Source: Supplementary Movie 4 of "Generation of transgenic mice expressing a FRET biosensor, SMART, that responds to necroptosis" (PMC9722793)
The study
The authors made transgenic mice carrying SMART, a FRET biosensor built from part of MLKL between the fluorescent proteins ECFP and Ypet. It was designed to report the MLKL shape change that accompanies necroptosis, a regulated form of cell death. They test it in isolated cells and in living mice.

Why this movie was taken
To try the sensor in the intestine of a living mouse given TNF (0.5 mg/kg, tail vein), a model of systemic inflammation. The ileum of an isoflurane-anaesthetised SMART mouse was pulled out, filled with saline, attached by its outer surface to a cover glass and imaged by two-photon microscopy. Intestinal epithelial cells are the cells of interest. Colour shows the FRET/CFP ratio, labelled 0.4-2.5; no colour bar is visible in the two frames checked, but blue is presumably low and red high. Single panel. The clock appears to be min:s relative to TNF injection, from -31:03 to 124:11, about 1 min per frame. The printed z value is in microns and differs between the first and last frames. No scale bar seen.

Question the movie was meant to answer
Can the sensor's ratio be followed in individual epithelial cells before and after TNF, and does it change?

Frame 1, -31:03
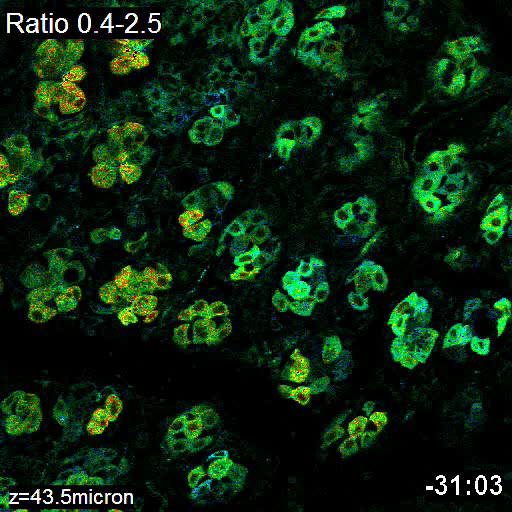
The ileal epithelium renews itself from crypts, pockets in which stem cells divide beside antimicrobial Paneth cells and send daughters toward the villi. Approached through the outer wall, the crypts appear here as separate rosettes of cells, probably cut near their bases, with stroma between them; the few thin, elongated profiles there may be stromal or vascular cells. SMART fills the cytoplasm of many crypt cells and leaves a dark centre, most likely the nucleus, though secretory granules could also exclude it. Signal strength differs between neighbours, probably reflecting expression or cell type.

TNF binding to TNFR1 normally favours survival and inflammatory signalling. From other work, when caspase-8 is restrained, RIPK1 and RIPK3 can instead drive MLKL phosphorylation, oligomerisation and membrane rupture. The experiment asks whether systemic TNF pushes individual epithelial cells down that route, with SMART reporting the MLKL-like shape change.

Now, 31 minutes before TNF, the crypts look intact, with cells still packed in their rosettes. Most cells hold intermediate ratios, but some, clustered in certain crypts, are already higher. This cannot be a TNF response; it may reflect cell state, handling of the gut, or unequal optical depth. Each cell therefore needs its own baseline, because a high ratio alone does not identify necroptosis.

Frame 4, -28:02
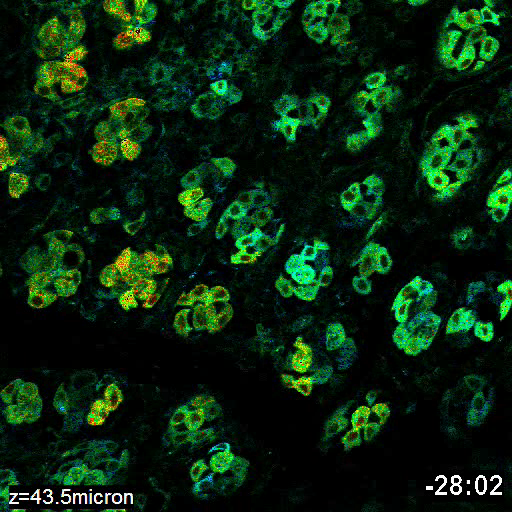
The epithelium is holding a steady baseline: over these three minutes the same crypts keep their higher or intermediate SMART ratios, even as the gut wall moves beneath the objective. The persistence of this cell-to-cell mosaic favours differences in cell state, sensor expression or optical depth over rapid signalling in individual cells. One pair of neighbouring crypt cells looks slightly lower than before, but that change is too small and isolated to call a response.

The cells also still hold SMART in their cytoplasm around dark centres, and I see no cell swelling, rupturing or leaving its rosette. The crypts and the stroma between them shift together but unevenly, as if the wall is stretching slightly, probably from smooth muscle tone, breathing or settling against the glass. Some crypts therefore present fresh cell profiles although the nominal depth is unchanged, so the appearance of a cell here means resectioning, not birth or sensor activation.

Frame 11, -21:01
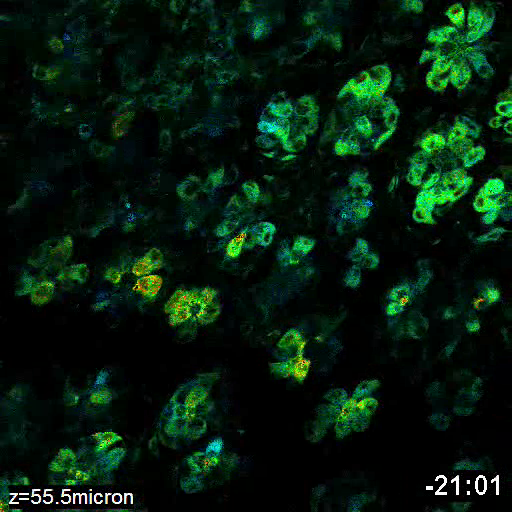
The crypts are still at their pre-TNF baseline; what changed is which level of the epithelium is being sampled. Until about -25 min the gut wall kept shifting, and crypts on one side shrank to small profiles as the plane probably slid off their bases. The focus was then set 12 µm deeper, toward the lumen, and several of those crypts now show wedge-shaped cells radiating around a common centre, probably the narrow crypt lumen where their apical ends meet. This supports the earlier reading that they had been cut near their bases.

The loss of many higher-ratio crypts elsewhere coincides with this step, so it is not evidence of cell death or a falling ratio. Some crypts in the same region remain higher. From -23 to -21 min, the newly sampled cells hold their ratios and arrangement. Small high-ratio specks at a few crypt centres also persist; they could be granules, luminal material or noisy ratios in dim pixels. Baselines must therefore be compared within this plane.

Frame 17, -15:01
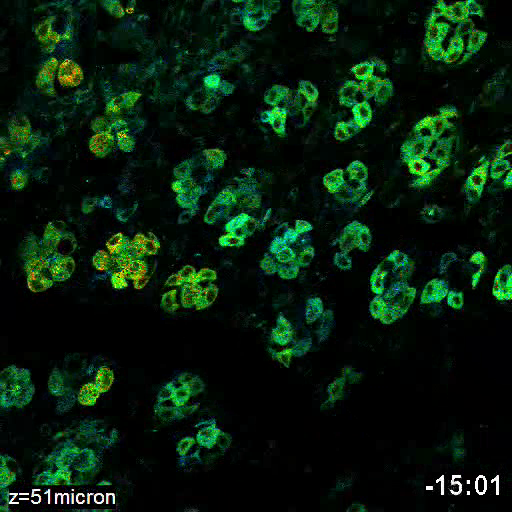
The crypts are still at their pre-TNF baseline. Refocusing 4.5 µm back toward their bases, at about -20 min, brings more epithelial cells into view, and several higher-ratio crypts return with it. This supports the earlier reading that their disappearance was a matter of sampling rather than death or a falling ratio. From -20 to -16 min these crypts stay higher while their neighbours stay intermediate. The slight drop in one of them by -15 min comes as the tissue shifts and its cell profiles change, so it cannot be read as signalling.

Many wedge-shaped profiles have given way to rounded cells with dark centres. Because epithelial nuclei sit basally and secretory granules apically, this favours nuclei as the SMART-excluded centres in most cells. High-ratio specks inside some of these dim centres are probably noise. The specks seen earlier at certain crypt centres have gone with the change of level, so they may have lain nearer the lumen. I see no convincing swelling, rupture or extrusion.

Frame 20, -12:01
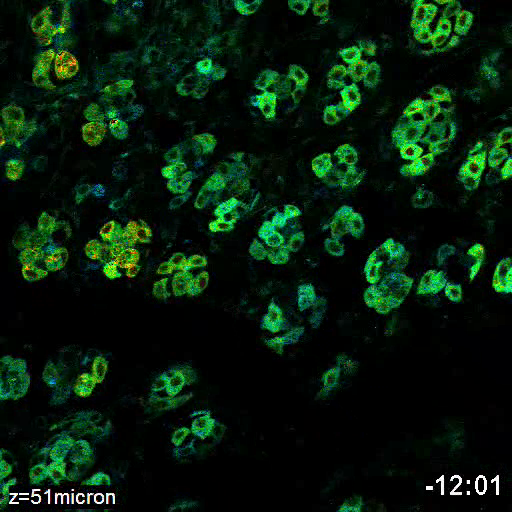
The crypt epithelium remains at its pre-TNF baseline, and the same individual cells can now be followed at one nominal depth, with SMART still in the cytoplasm around dark nuclei. The wall slides slowly and unevenly, carrying whole crypts along, but neighbouring cells keep their contacts and I see none swelling, bursting or leaving the epithelium.

Most higher-ratio cells cluster on one side of the field, which suggests a regional influence such as optical depth or local tissue state. Depth alone explains this less well within a crypt, where a rounded high-ratio cell persists beside lower-ratio neighbours, so cell type, physiology or sensor level probably contributes. A few higher-ratio crypts end slightly lower, but their profiles also change as they drift, so this is not clear signalling. It does show that a later TNF response must exceed this small baseline wander.

Thin cells lying along some crypt margins move with them and are probably pericryptal fibroblasts, though capillary endothelium is possible.

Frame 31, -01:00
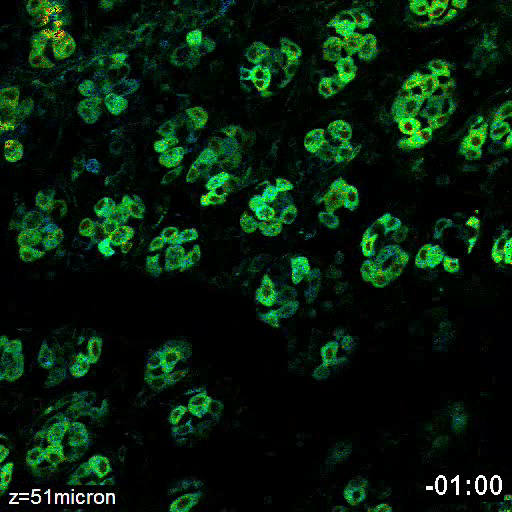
The baseline now drifts, and in opposite directions on the two sides of the field, before any TNF. The higher-ratio crypts hold until about -11 min, then sink steadily toward the intermediate ratio of their neighbours. In the most obvious one, a rosette of about ten cells, the ratio is only a little lower at -10 min, has clearly fallen by -7 and -5, and is close to the rest of the epithelium by -1. Other crypts on that side follow, though a few cells remain higher. Crypts on the opposite side instead creep upward, a small but steady rise that has been under way since the refocus at -20 min.

A decline shared across a region fits a local influence better than independent signalling in each cell. The wall may be settling against the glass, so that less tissue or blood absorbs the CFP light; recovery from handling or uneven bleaching of the two fluorophores is also possible. The cells keep their outlines, dark nuclei and contacts, with no visible rupture or extrusion. An uneven tissue shift after -3 min brings new profiles into view, but the decline began earlier. A TNF response must therefore be judged against a baseline that slopes down on one side and up on the other.

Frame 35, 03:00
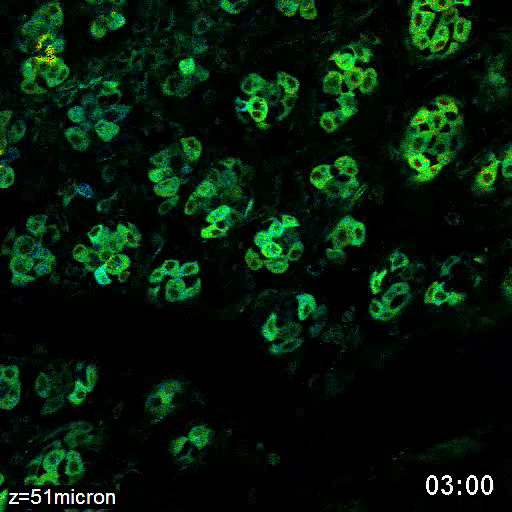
TNF enters the blood at 0:00, but over the first three minutes the crypt epithelium shows no SMART response. The regional decline simply carries on through the injection: crypts on the formerly higher side are lower again at 3 min, with no break at 0:00, and now sit at or slightly below their neighbours. On the opposite side the ratios stay intermediate, including the large crypt with a few slightly higher cells at its margin. Injection therefore does not visibly disturb the readout at once.

This silence is expected. Circulating TNF should reach the mucosal capillaries quickly, but must still cross into the tissue and bind TNFR1. In other cells, the first receptor complex and NF-κB signalling begin within minutes, whereas RIPK3 activation and MLKL oligomerisation usually take much longer. None of these steps is visible here.

Some crypts beside the dark, cell-poor band shrink or vanish, starting by the injection frame, too early for TNF-driven death. Whole neighbourhoods then slide together, most strongly by 3 min, so resectioning explains the loss better. Cells that remain in view keep their dark nuclei and contacts, without visible rupture or extrusion.

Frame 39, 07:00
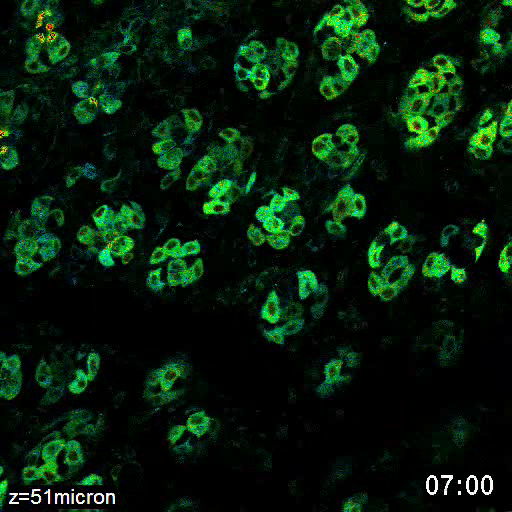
The crypt epithelium still shows no SMART response seven minutes after TNF. Cells that stay in view, including those of the large crypt with slightly higher cells at its margin, keep their ratios, dark nuclei and contacts. TNFR1 signalling may already have started, but SMART would not report its early steps, only a later MLKL-like shape change.

The gut wall moves back and forth slightly until 6 min, then shifts more strongly by 7. Crypt cells reappear beside the dark, cell-poor band, faintly at 5 min and clearly at 7, and another crypt gains several profiles. These returns strengthen the view that the earlier losses were resectioning, not death.

High-ratio specks persist in one crypt and become prominent at another's centre by 7 min, as the wall shifts. Their place where apical ends meet suggests Paneth granules or luminal material, perhaps autofluorescent. The surrounding cytoplasm stays intermediate or low, so they are poor evidence of MLKL activation.

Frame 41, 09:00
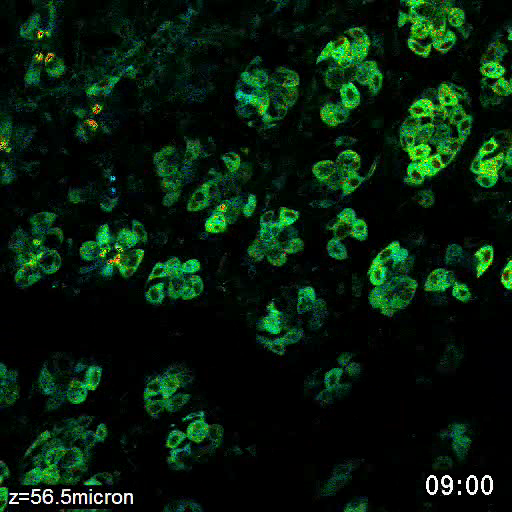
The crypt epithelium still shows no SMART response nine minutes after TNF. Cells that stay identifiable, including the slightly higher ones at the lower margin of the large crypt, keep their ratios and their contacts. What changed is the level sampled: by 8 min the wall had slid and several crypts had lost profiles, then a refocus 5.5 µm toward the lumen brought many back by 9 min, arguing again that those cells were never lost.

The deeper plane also shows cell polarity. Several cells that had dark centres now appear more evenly filled, as expected if the plane passes from basal nuclei into cytoplasm. High-ratio specks become prominent at the middle of one crypt and persist in others whose surrounding cells have faded. This favours apical granules or luminal material, since MLKL activation should raise the ratio through a cell's cytoplasm. The fading coincides with the refocus, so it does not indicate death. I see no convincing rupture or extrusion.

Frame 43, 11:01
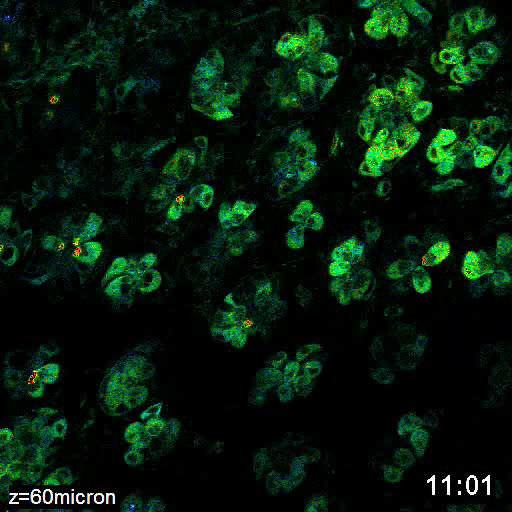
The crypt epithelium still shows no SMART response at 11 minutes. From 9 to 10 min the cells hold still at one depth, and their ratios, nuclei and contacts are essentially unchanged, so this minute is a clean comparison. The slightly higher cells at the lower margin of the large crypt keep their ratio even after the wall slides and focus moves another 3.5 µm toward the lumen by 11 min.

That step follows cells along their apical-basal axis. In a small three-cell cluster, one cell loses its dark nucleus, fills with cytoplasm and shows a high-ratio speck at the tip facing its partners. Specks also appear near the middle of two other crypts. This strengthens the case for apical granules, perhaps in Paneth cells, or luminal material, though very bright pixels could distort their ratio. Below the dark, cell-poor band, several crypts regain cell profiles, consistent with resectioning. I see no convincing rupture or extrusion.

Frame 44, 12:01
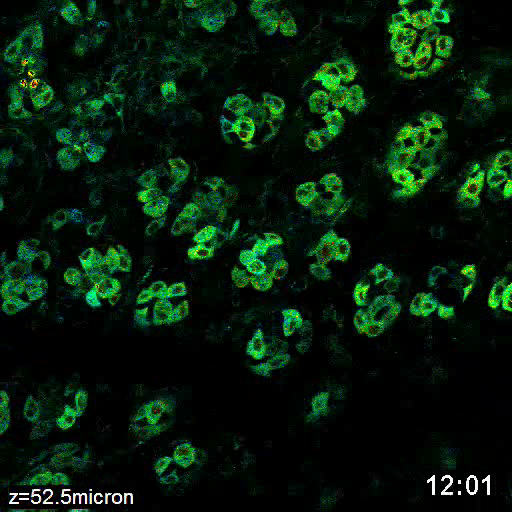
The crypt epithelium still shows no SMART response 12 minutes after TNF. The focus has moved back 7.5 µm toward the crypt bases while the wall slid sideways, so single cells are hard to match, but whole crypts can be matched by their arrangement. Most cells keep intermediate ratios, and the large crypt's margin is no higher than before. Scattered high-ratio pixels inside dark nuclei are probably noise where SMART is scarce.

The step reverses the previous one along the cells' apical-basal axis: cytoplasm-filled profiles give way to rounded cells with dark nuclei, and most specks at crypt centres vanish. That supports an apical or luminal source for the specks. They persist in a crypt at one edge of the field, whereas crypts beyond the dark, cell-poor band lose profiles, probably because the wall is tilted and the plane has passed below their bases. Neither change indicates death, and I see no convincing rupture or extrusion.

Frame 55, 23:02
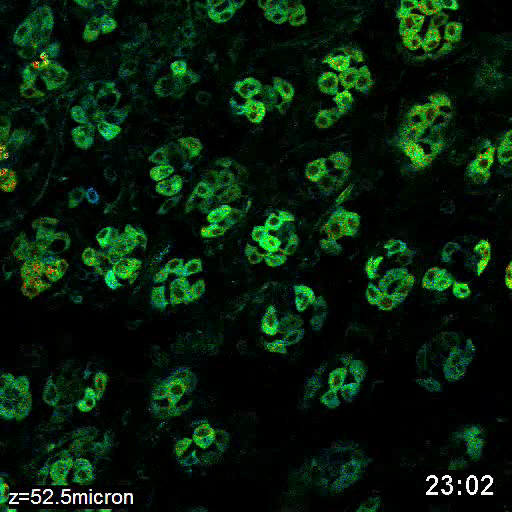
A first SMART rise after TNF now appears in one crypt at the edge of the field. Its cells were at their lowest ratios until about 15 min after injection; by 19 min several adjoining cells at its lower end are higher, and their ratio rises further through 21 and 23 min while the rest of the crypt and the next crypt stay intermediate. Unlike the earlier specks, the rise spreads through cell bodies, as expected of this sensor, which does not itself move to the membrane in necroptotic cells (PMC6203740).

The crypt's history weakens it as a TNF response. It was one of the higher-ratio crypts before injection, with high cells in the same part, and by 23 min it has only regained that level. The local influence that lowered it may simply have reversed. A few cells engaging RIPK3 signalling remains possible, perhaps Paneth cells, which express RIPK3 (PMC4855677). Another high-ratio cell lies at the field edge, but the tissue carried it into view, so its baseline is unknown. I see no rupture or extrusion.

Elsewhere ratios hold. The large crypt fades at 21 min and returns by 23, so that was resectioning, not death.

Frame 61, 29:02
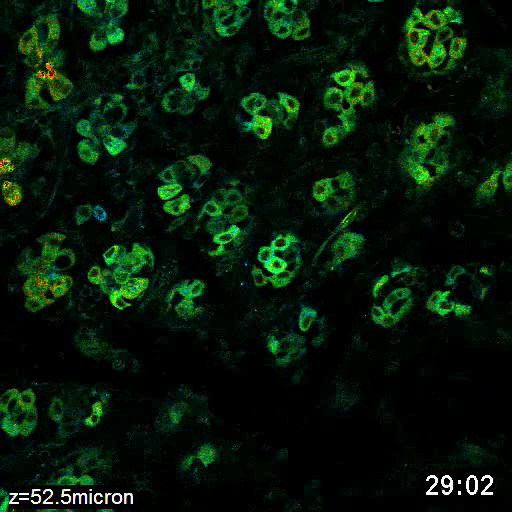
The SMART rise does not progress in the first crypt, but begins in another crypt on the same side. In the first, the cells at the lower end hold a plateau above their neighbours from 23 to 29 min, while the high-ratio cell nearer the field edge stays intact. Full MLKL activation would be expected to progress toward membrane rupture, so a plateau at the pre-injection level leaves room for a partial or reversible sensor change, or for a local influence on the readout.

A second crypt now follows: around the specks where its wedge-shaped cells meet, the ratio climbs through the cell bodies from about 26 min and is clearly higher by 28 to 29. The same cell outlines can be followed throughout, so apical granules alone do not explain it. This crypt too was among the higher ones before TNF, and it is now approaching that level; a nearby rosette with the same history starts to edge up at 29 min. Crypts with a shared past rising one after another again suggest something regional rather than independent decisions by single cells.

Most other crypts hold their ratios. Those beyond the dark band fade together by 24 min, as a wall shift also brings a long, thin cell, probably a stromal fibroblast or capillary endothelial cell, into view. That timing favours resectioning over death.

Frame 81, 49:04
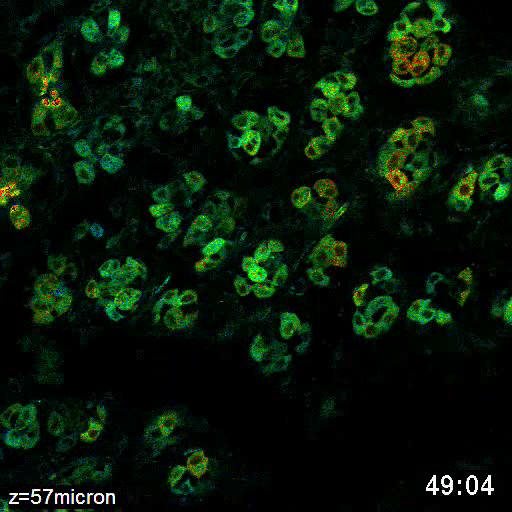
The SMART signal now shifts from one side of the epithelium to the other. On the formerly higher side, the second crypt and the neighbouring rosette rise through their cell bodies to about their pre-TNF levels by 31 to 39 min, then fall back, the rosette most clearly, by 45 to 49 min. Their cells stay intact. A rise and fall within about 20 minutes, shared by neighbouring crypts, fits a reversible regional influence better than commitment to necroptosis.

On the opposite side a stronger candidate develops. In a far-side crypt, adjoining cells rise mostly between 36 and 38 min, just as the focus is moved; but the same cells cut in a similar way at 31 min were intermediate, and they climb further to 49 min. In the large crypt, one cell at the lower margin is clearly high by 39 min and nearby cells follow steadily at constant nominal depth. One of a neighbouring pair of cells also rises.

This slow, uneven rise exceeds the slight upward creep seen on this side before TNF. It could be an MLKL-like shape change downstream of TNF, perhaps via RIPK3, though local stress or optics remain possible; differences between touching cells argue against optics alone. The cells remain intact.

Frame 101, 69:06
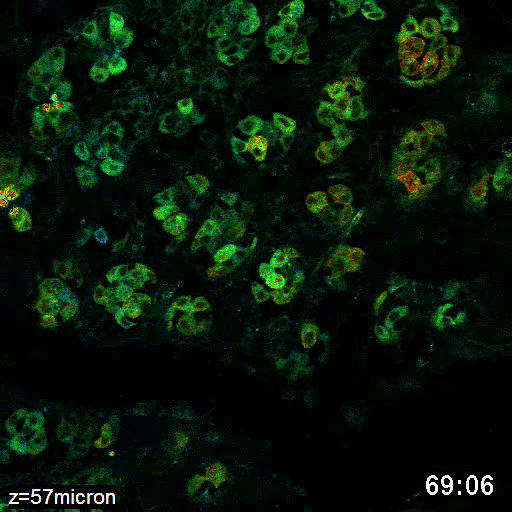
The elevated SMART signal is now sustained in the far-side crypts, and one cell in a more central crypt joins the candidates. At constant nominal depth, that cell is mostly intermediate at 49 to 56 min, starts to rise around 59 to 62 min and is clearly higher by 69 min, while neighbours touching it change little. Such a cell-by-cell rise is hard to explain by optics alone and fits an MLKL-like shape change, although its profile also alters slightly as the wall shifts.

The far crypt and the lower margin of the large crypt stay high for these 20 minutes, with cells still outlined and in contact. In other cells, ESCRT-III repair can delay rupture after MLKL activation, so intact cells do not exclude it; nor do they prove it.

Central specks in one opposite-side crypt shrink after 62 min while its cells remain, again favouring granules or luminal material. Crypts bordering the dark band lose profiles as the wall slides, probably through resectioning.

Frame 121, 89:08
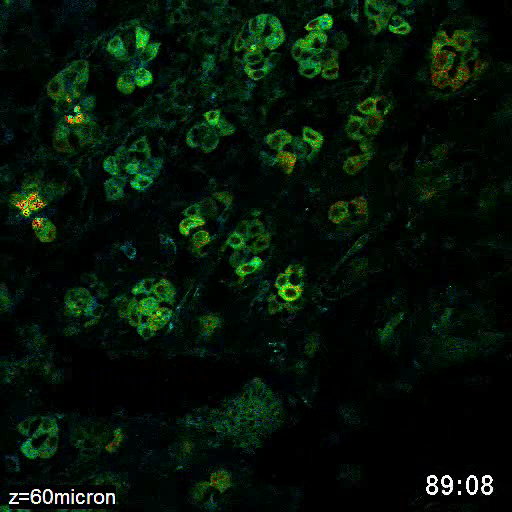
The candidate response is now sustained in single cells, still without clear lysis. In the central crypt, the cell that had risen by 69 min stays high to 89 min and ends slightly higher, while the cells touching it remain intermediate. The far-side crypt also stays high. That fits a lasting MLKL-like shape change, but its link to TNF or cell death remains unproven.

A second single cell behaves differently. In another crypt, a cell rounds up and rises from about 71 min, stays raised to 85 min with a dark gap separating it from its neighbour, and then narrows, losing about a fifth of its diameter by 89 min while that neighbour keeps its size. It could be shrinking and dying, or the plane could be sliding off its end, since nearby crypts also lose profiles. Necroptotic cells usually swell, so shrinkage alone would fit apoptosis better.

The large crypt nearly vanishes at 76 min, returns with high cells after a 3 µm step toward the lumen, then fades again by 89. Its return shows that the first loss was resectioning; the second is probably the same.

In the dark band, dim patches of small, tightly packed profiles are prominent from about 82 min and change position from minute to minute; a similar patch was visible between about 27 and 35 min. They could be leukocytes within a lymphatic or vein; nothing identifies them as dying cells.

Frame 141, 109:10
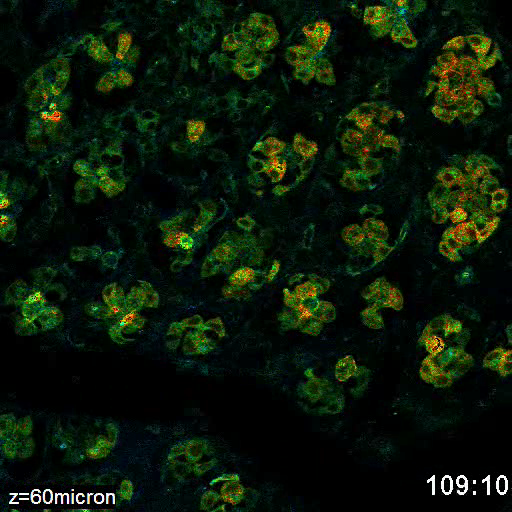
Most crypts now show a higher SMART ratio, but they rise together, and with a change of section. Ratios largely hold until 97 min. At 98 min the plane slips toward the lumen, despite the unchanged printed depth: wedge-shaped cells replace rounded ones and far-side crypts return. In the same minute the ratio starts up across the whole field, reaching a plateau by about 105 min, while the surrounding stroma rises only slightly. Deeper sections soon after TNF did not show such high cell bodies, so section level alone is not enough; but one isolated crypt cell jumps between 99 and 101 min exactly as its nucleus leaves the plane. Simultaneous onset fits optics, section level or a shared stress such as poor blood flow better than cells entering necroptosis one by one, though a broad MLKL-like shape change is not excluded.

The rounded cell seen earlier narrows to less than half its former diameter by 97 min, its neighbour curving around it. In the deeper section it is a compact body, about two-thirds of its earlier width, pressed against that neighbour, whose ratio has risen. It is the movie's best candidate for a shrinking, dying cell, but a cell cut near its end could look alike. I see no burst.

The packed profiles in the dark band shift while nearby crypts barely move, and are gone by 94 min; this favours mobile cells, probably leukocytes in a vessel, over epithelium.

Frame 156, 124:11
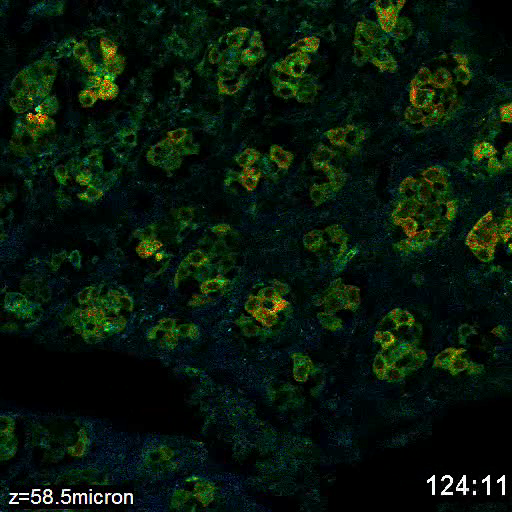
The broad SMART elevation eases slowly and then recedes more clearly in the last few minutes, with no visible wave of cell death. Ratios slip a little from about 110 min; from 119 to 124 min many cells of the far-side crypts drop toward intermediate values, while some at the lower margin of the large crypt stay higher. A central rosette and a newly exposed far-side crypt also remain high, so this is not a field-wide reset.

Most of this fall accompanies a wall slide that begins at about 118 min, before the final 1.5 µm refocus at 123. The isolated crypt cell is telling: it stays high while cut without its nucleus, and drops between 117 and 123 min as its nucleus returns to the plane and lower-ratio neighbours appear around it. Section level therefore accounts for part of the broad elevation, although a partly reversible sensor change remains possible. From 122 min the dark band again holds a patch of small, low-ratio profiles; its abrupt arrival resembles the mobile, probably leukocyte-filled patches seen earlier, though stroma or vessel wall is possible.

Two hours after TNF, single-cell increases are convincing as sensor changes and compatible with an MLKL-like shape change, but the drifting baseline and lack of clear rupture or extrusion leave necroptosis unproven.

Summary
Ileal crypt cells carry SMART, whose FRET/CFP ratio rises in necroptosis, dependent on RIPK3 and MLKL (PMC6203740). TNF receptor signalling usually favours survival and inflammation, and reaches this step only under certain conditions. Before TNF, many crypts on one side had high ratios (-31:03), which sank from about -11 to 3 min, while the other side crept slowly upward. After injection at 0:00 nothing changed abruptly. From about 17 to 35 min the formerly high crypts rose again, only to about their pre-TNF level, and partly fell back by 49 min. From 36 to 49 min, ratios rose above baseline through cell bodies in crypts on the opposite side, with neighbours unequal; one central cell followed at 59 to 69 min and stayed high to 89 min. At 98 min the section slipped deeper and most crypts rose together, levelling off by about 105 min and partly receding by 124 min. The wall slid and was refocused repeatedly, so whole crypts came and went by resectioning. I saw no clear rupture; one rounded cell narrowed between 85 and 97 min and may have been dying.

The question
The movie answers partly. SMART can be followed in single crypt cells over minutes to tens of minutes, but tissue sliding and refocusing prevent continuous tracking of most cells. The ratio does change after TNF: at 11:01 cell bodies are mostly intermediate, whereas at 49:04 several cells in the same region are clearly higher than their neighbours. The best single-cell evidence is the central-crypt cell from 49 to 89 min. The widespread late rise is weaker, because it starts in the minute the section changes, and one isolated cell is high only while cut without its nucleus. TNF as the cause is not established: ratios drifted up and down by similar amounts before injection (-31:03, -01:00), and no vehicle-injected ileum is shown. In the paper's untreated kidney movie the ratio stays flat for over two hours, so drift is not inherent to the sensor, but that is another organ. Necroptotic death is not demonstrated.

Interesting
1. Crypts on one side were high before TNF, fell, returned to about the same level by 35 min and partly fell again. This could reflect handling stress, blood flow or local optics. I am sure of the swings, but not of their cause. Vehicle-injected mice and an MLKL-insensitive sensor, imaged at matched depth, would separate these.

2. Some crypt cells rose while touching neighbours did not, and stayed intact for tens of minutes. Paneth cells, which express RIPK3 (PMC4855677), might engage it more readily, or ESCRT-III membrane repair might delay lysis. The unevenness is fairly certain, but the cell identity and mechanism are guesses. The one cell that rounded and narrowed might instead be apoptotic, or merely cut near its end. A Paneth reporter, a death dye, phospho-MLKL and cleaved caspase-3 staining of the same crypts, and RIPK3-deficient SMART mice would test this.

3. High-ratio specks recurred where cell apices meet, even early after TNF (11:01), and often came and went with focus. They are probably autofluorescent granules or luminal material, with moderate confidence. Non-transgenic littermates and lysozyme staining would show whether they depend on SMART and belong to Paneth cells.

